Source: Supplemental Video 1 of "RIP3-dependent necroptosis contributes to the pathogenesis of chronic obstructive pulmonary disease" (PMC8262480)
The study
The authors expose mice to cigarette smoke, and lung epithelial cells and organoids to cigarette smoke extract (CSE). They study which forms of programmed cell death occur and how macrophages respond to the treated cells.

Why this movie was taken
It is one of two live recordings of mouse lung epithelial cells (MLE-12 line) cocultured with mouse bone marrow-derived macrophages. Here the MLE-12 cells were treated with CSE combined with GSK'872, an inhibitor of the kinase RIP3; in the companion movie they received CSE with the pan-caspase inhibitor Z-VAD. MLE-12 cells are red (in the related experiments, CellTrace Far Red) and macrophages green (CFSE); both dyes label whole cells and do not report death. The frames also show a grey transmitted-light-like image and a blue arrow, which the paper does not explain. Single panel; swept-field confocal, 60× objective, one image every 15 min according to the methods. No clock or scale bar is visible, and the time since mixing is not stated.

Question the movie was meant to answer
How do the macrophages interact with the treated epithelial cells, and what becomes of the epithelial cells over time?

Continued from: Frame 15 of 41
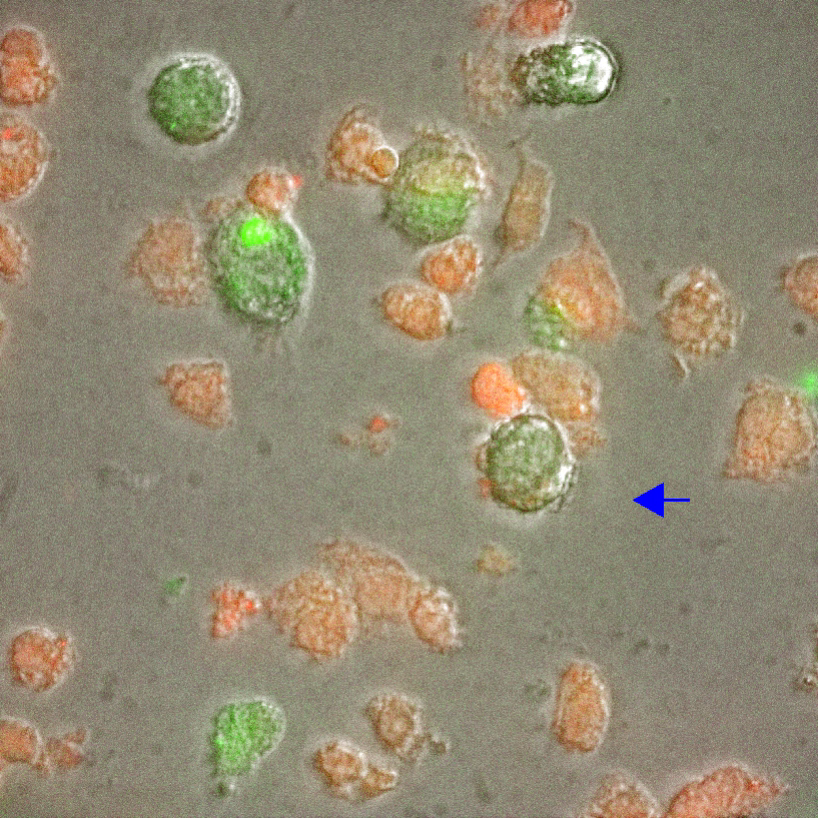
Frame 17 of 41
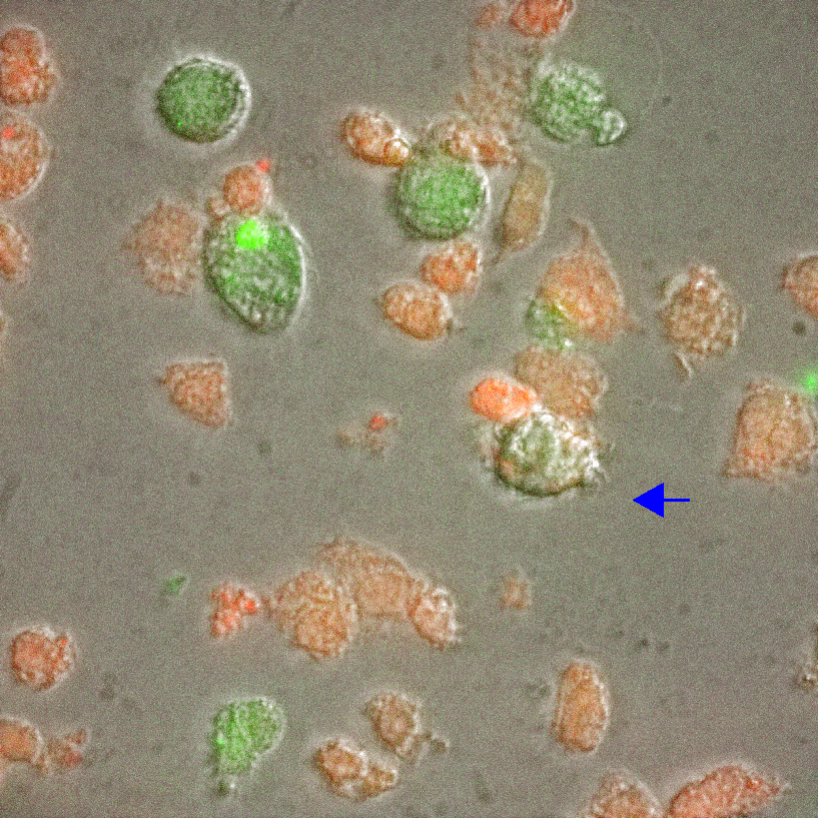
The upper macrophage appears to be dying by lysis, so the most drastic change this time is in a phagocyte rather than an epithelial cell. Within one interval it lost its bright, elongated profile and became a pale, granular body with a clear bleb, while a huge, thin-walled, faintly CFSE-labelled balloon rose from its side. Membrane lifting off a failing cortex as water enters would produce this, though no permeability dye confirms rupture, and the trigger (residual CSE, handling or its target) is unknown. Its pale epithelial neighbour is more exposed, flat and granular.

The central macrophage slid off its doubly labelled region, which separated into a granular MLE-12 cell along its top, so my engulfment candidate was another overlap. Its older target has compacted and turned, still gripped by the bleb end.

Beside the arrow, the macrophage has become rough and ruffled while pressing against the epithelial pair, and the bright MLE-12 cell has stretched toward it, suggesting traction. As it moved, it left no MLE-12 dye where the small epithelial body had lain, and labelled patches within its outline travelled with it. It has therefore picked the fragments up, by ingestion or firm surface binding, rather than merely lying over them. The roughening may be vigorous probing or early injury.

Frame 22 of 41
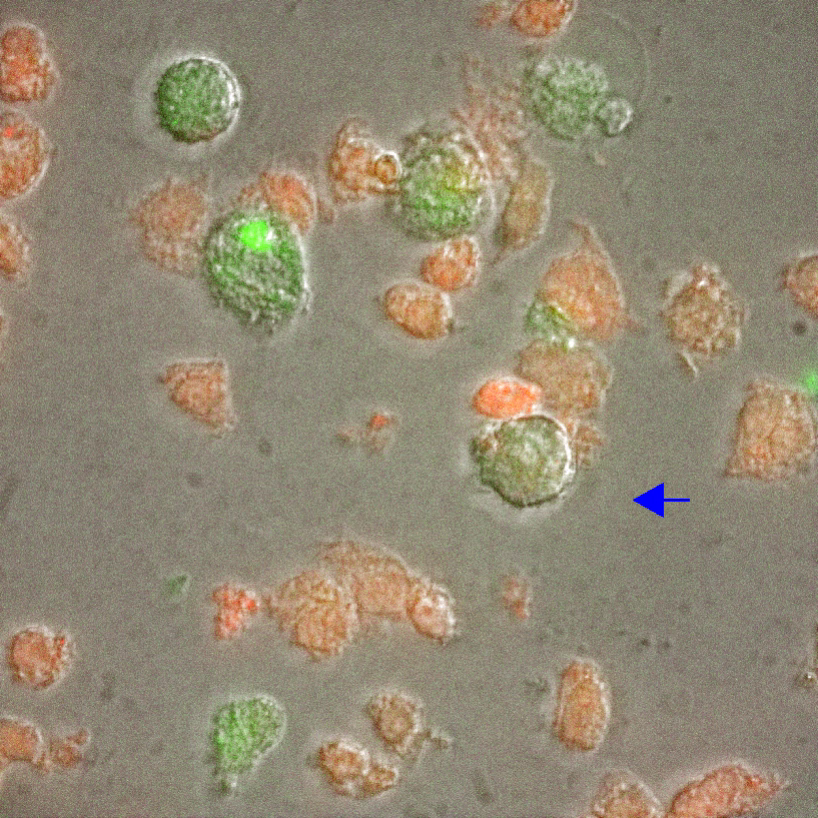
The central macrophage now gives the strongest case for engulfing an epithelial cell. It advanced over the granular MLE-12 cell along its top, and for three successive images that cell's material has stayed inside a continuous curved margin, with mixed signal deepening toward the macrophage's middle. A closing actin cup fits, but earlier coverings reversed, so a sealed phagosome is unproven. Its older target stays outside, more ragged, with the dyed bleb now a sharply rounded sphere between them.

The large macrophage's epithelial neighbour slid around its shoulder and flattened there, again handled without uptake.

The upper macrophage stayed pale and nearly motionless, its balloon persisting and its small bleb rounding, which supports death; retained CFSE does not argue against this, because the dye binds proteins covalently.

Beside the arrow, the macrophage lost its ruffles and rounded up, uncovering an epithelial fragment at its flank. The ruffling was therefore probably transient probing, though rounding could also mark injury. MLE-12 dye is now dispersed in patches through its outline, well above the level in macrophages that touch no epithelium, which supports ingestion and break-up of small fragments. Untouched MLE-12 cells barely changed.

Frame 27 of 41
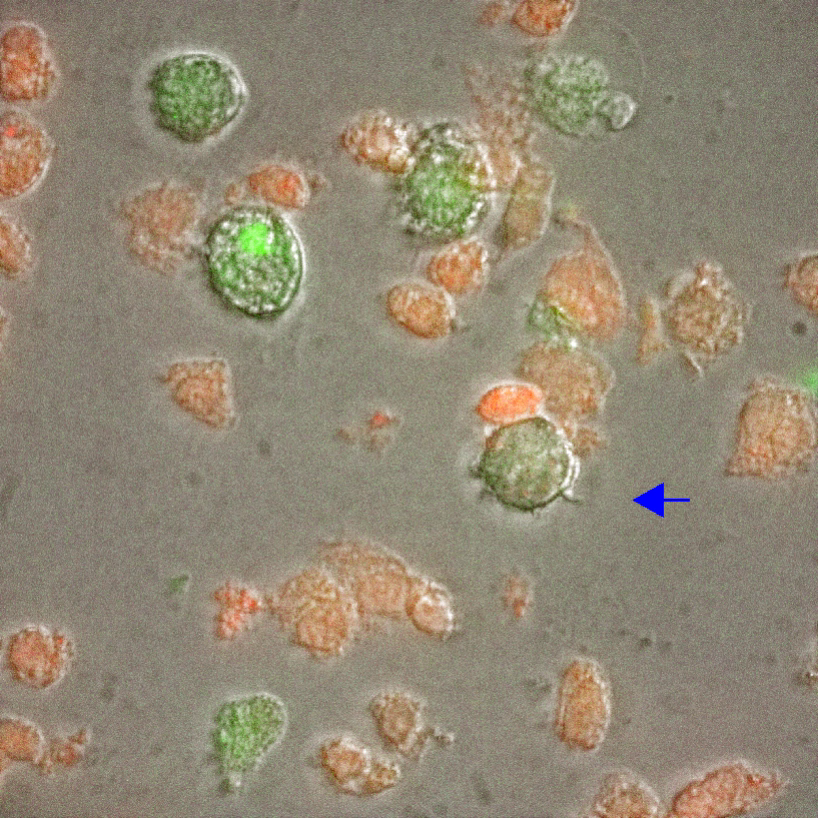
The macrophages keep gripping epithelial cells without clearing them, and two of the phagocytes are changing internally or at their surface. The large macrophage has pulled in its frayed lower edge and become a smooth oval packed with refractile granules, probably vesicles or vacuoles. Digestion of small debris or early stress could produce these, but no whole target entered: the MLE-12 cell on its shoulder came free, compacted, with small lobes at its ends that suggest blebbing.

The central macrophage drew its older target closer. The target swung and narrowed, and its spherical bleb lost its separate outline at the interface, so it was compressed, covered, reabsorbed or taken up. The macrophage's surface has become knobbly, and its mixed signal has shrunk to one side, where epithelial material lies outside. This weakens my strongest engulfment case; partial digestion is less likely than renewed slippage.

Beside the arrow, the macrophage ruffled briefly and rounded again, keeping its hold on the bright MLE-12 cell. The upper macrophage stayed pale and inert, and untouched MLE-12 cells kept their shape and dye.

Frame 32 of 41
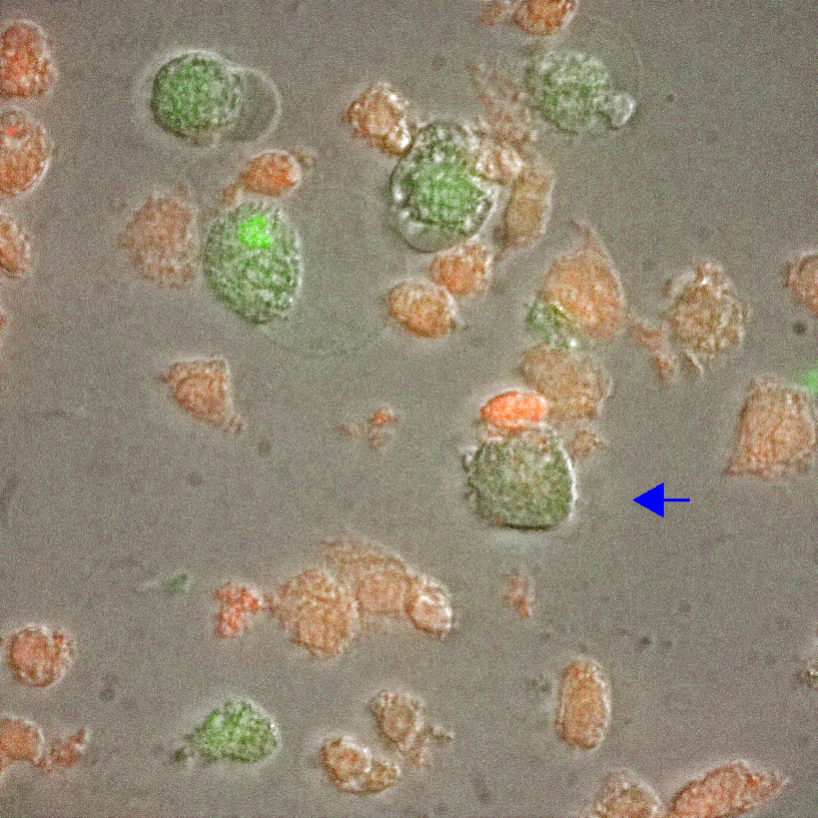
Lytic death now appears to be spreading among the macrophages, while most of the epithelial cells they were handling persist. The large macrophage first swelled into a smooth, enlarged oval; by the next image, nominally 15 min later, it had lost its sharp rim and refractile granules, leaving a pale, granular body beside a huge, thin-walled balloon. This repeats the upper macrophage's sequence and fits water entry lifting membrane off a failing cortex. A compact, strongly CFSE-labelled body stayed in the remnant, so it is bound material, perhaps an earlier meal or an inclusion, rather than soluble cytoplasm. The granules were probably early stress more than digestion.

The round macrophage near it is growing a clear, CFSE-poor bleb over several images, and the central macrophage has raised a clear blister along its lower margin. Both may be following, though blebs can retract. In mouse bone marrow-derived macrophages, both pyroptosis and necroptosis produce such balloons as the membrane ruptures [PMC6294780], so the shape does not name the route; carried-over CSE or illumination could be the trigger.

Beside the arrow, the macrophage has broadened and become granular while still touching the bright MLE-12 cell. The small tapered macrophage apart from the group, nearly still until now, pulled in its tail within one interval and contracted without ballooning. Untouched MLE-12 cells barely changed.

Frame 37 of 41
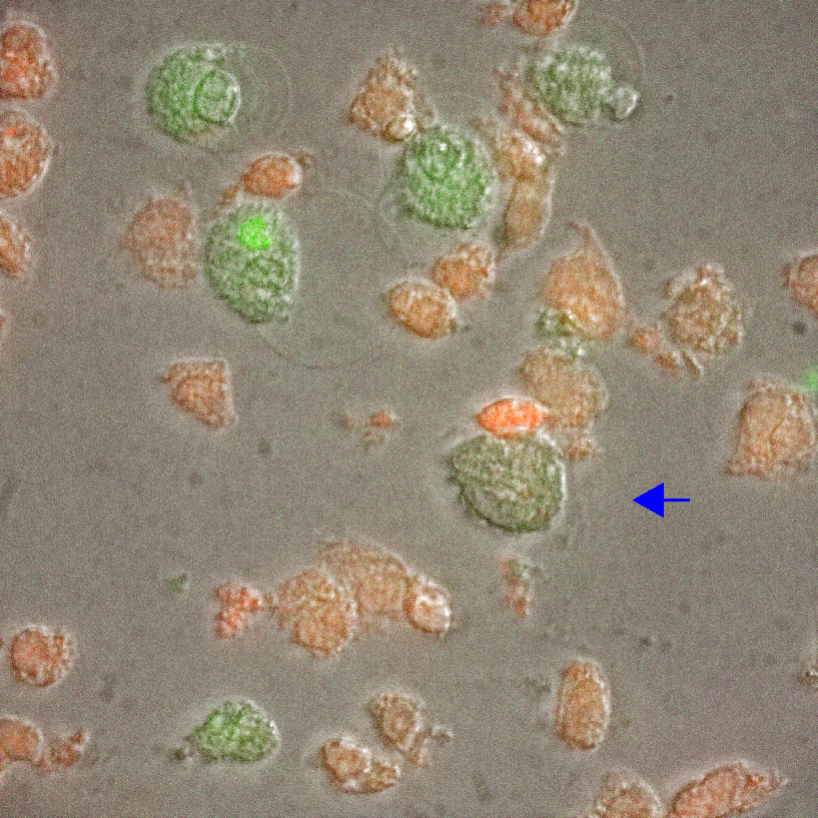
Both macrophages that were blistering have now gone through the same ballooning sequence, bringing the apparent lytic deaths to four and making reversible blebbing unlikely. In the round macrophage, the bleb stayed clear while it enlarged, then filled with CFSE-labelled material, and over the next images became a huge, nearly empty shell. The central macrophage followed about one image later, losing its sharp, knobbly rim as a faintly labelled balloon swelled and paled. Soluble labelled protein probably flowed into the bleb and then leaked or was diluted as water entered, while bound protein stayed in the granular body. A ring now visible in each body may be the nucleus.

The central macrophage's older target survives outside, more spread, with its spherical bleb visible again, so the bleb had probably been covered or compressed, not taken up. The macrophage beside the arrow still changes shape and contacts the bright MLE-12 cell; its transient small bleb and coarse interior suggest stress, not yet lysis. Untouched MLE-12 cells barely changed.

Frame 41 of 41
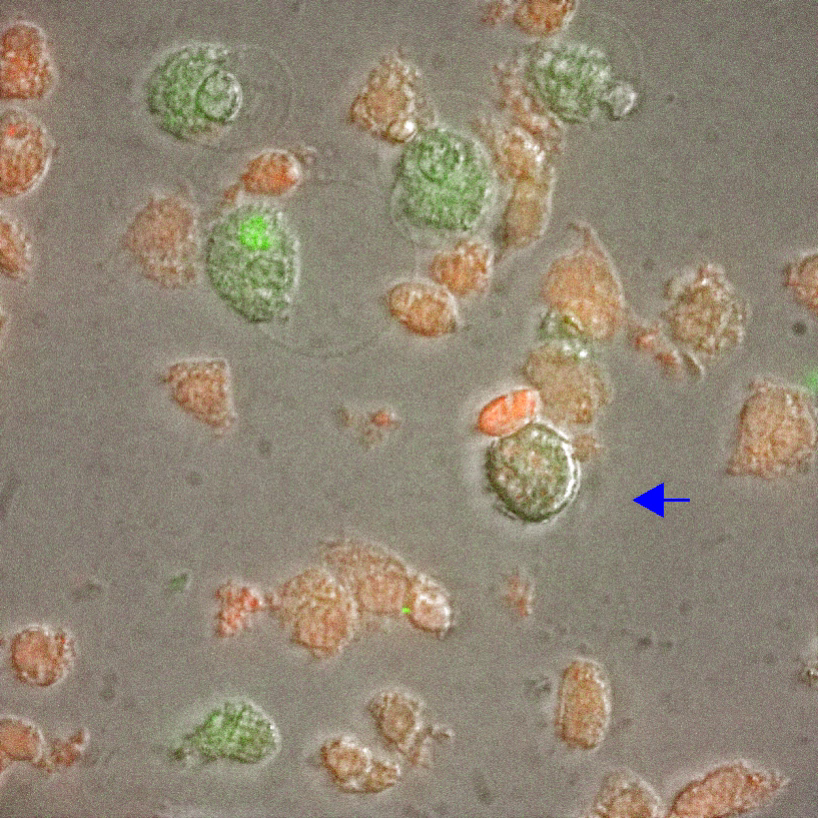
The last visibly active macrophage, beside the arrow, has pulled in and rounded up without clearing its bright neighbour. Its ragged spread margin contracted mostly in the first two intervals, leaving a granular sphere about a fifth narrower, with small surface folds still shifting along its edge. Actomyosin contraction with loss of substrate adhesion probably drove this. It resembles earlier rounding that reversed, and nothing balloons, though early injury is possible. The bright MLE-12 cell tilted as the macrophage retracted, so their adhesion held, and it remains outside and strongly dyed. MLE-12-labelled specks are scattered through the macrophage's outline; they stayed with it as it moved, and its overall MLE-12 signal, undetectable at the start, is now at its highest. Ingestion and breakdown of small fragments is the best reading, although without depth information or a lysosome marker, surface-bound debris is not excluded.

The four ballooned macrophages stay in place, their shells persisting or fading, which supports death over reversible blebbing. Untouched MLE-12 cells barely changed. In this field, then, macrophages repeatedly gripped and pulled on CSE/GSK'872-treated cells and one gathered epithelial fragments, yet no whole-cell engulfment was established, and the clearest lytic deaths were among the phagocytes. Retained dye does not prove the remaining epithelial cells are alive.

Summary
In lung, macrophages normally recognise "eat-me" signals on dying epithelium, wrap actin-driven membrane around the cell and digest it. Here, with RIP3 inhibited, most CSE-treated MLE-12 cells were already rounded and granular at the start, and untouched ones barely changed over about 10 h (nominal, at 15 min per frame). Macrophages supplied most of the activity. From 0 to about 4 h they crawled over, gripped and pulled epithelial cells, but covered cells repeatedly re-emerged. The macrophage beside the arrow spread over a small MLE-12 body between about 1 and 3 h, left none of it behind when it moved on, and thereafter carried MLE-12-labelled patches and specks to the end. From 3.75 h the macrophages began to fail: the upper one turned pale and granular beneath a thin-walled balloon. The large macrophage followed at 7.5 h, and the round and central ones at about 8.5 to 9 h, probably as water entered through damaged membranes. At 10 h the macrophage beside the arrow was rounded but not ballooned, its bright MLE-12 neighbour still outside.

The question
The movie answers partly. Macrophages engage treated epithelial cells by prolonged, force-bearing contact, but no whole-cell engulfment was established: apparent enclosures at frame 6 reversed by frame 7, and the strongest later candidate (frame 22) weakened by frame 27. Uptake of a small epithelial body is well supported beside the arrow: MLE-12 signal within that macrophage rose from undetectable (frames 1 to 4) to well above that of macrophages touching no epithelium, while the body disappeared from the substrate by frame 16. Its dispersal into specks fits digestion, though firmly bound surface debris is not excluded. Most epithelial cells persist, some reshaped or blebbing at contacts. Their death mode cannot be read: stable shape and retained dye fit living, arrested or already dead cells. One field without an untreated or CSE-only control cannot show what GSK'872 changed.

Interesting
First, four macrophages ballooned in sequence while epithelial cells did not. None of about ten macrophages visibly ballooned in the companion Z-VAD field, which argues against illumination alone if exposures matched. Balloons accompany both pyroptosis and necroptosis in mouse bone marrow-derived macrophages [PMC6294780], so shape does not name the route. CSE carry-over is possible, although in human macrophages CSE alone did not cause lysis without added LPS [PMC10676397]; carried-over Z-VAD might instead have protected the companion's macrophages. I am fairly confident of lysis, not of its cause. Test with propidium iodide, LDH release, gasdermin D- or MLKL-deficient macrophages, Z-VAD added to macrophages, and macrophages imaged alone or with untreated cells.

Second, macrophages held targets for hours without closing around whole cells, yet one collected fragments. Eat-me signals may have been weak, CD47 may have persisted, or carried-over smoke products may have impaired engulfment; smoking suppresses efferocytosis in other work [PMC7387437]. Soft targets can also favour nibbling over whole-cell phagocytosis, as shown for antibody-coated cells [PMC12716991]. The repeated release is clear; the reason is a guess. Test with annexin V, CD47 blockade, a pH-sensitive target dye and z-stacks.

Third, the doubly labelled macrophage shrank from a bright round body (frame 1), mostly within the first 1.5 h, to a small, dim remnant between epithelial cells (frames 10 to 41). Its mixed signal always marked overlap with the spread epithelial cell, so it shows no uptake in either direction. By 3 h it had lost about four-fifths of its CFSE signal, against about three-fifths in the round macrophage, so bleaching explains only part; it also began out of focus. It may have fragmented, slipped beneath the cells or been partly ingested by epithelium. Confidence is low. Test with three-dimensional imaging and separate membrane labels.

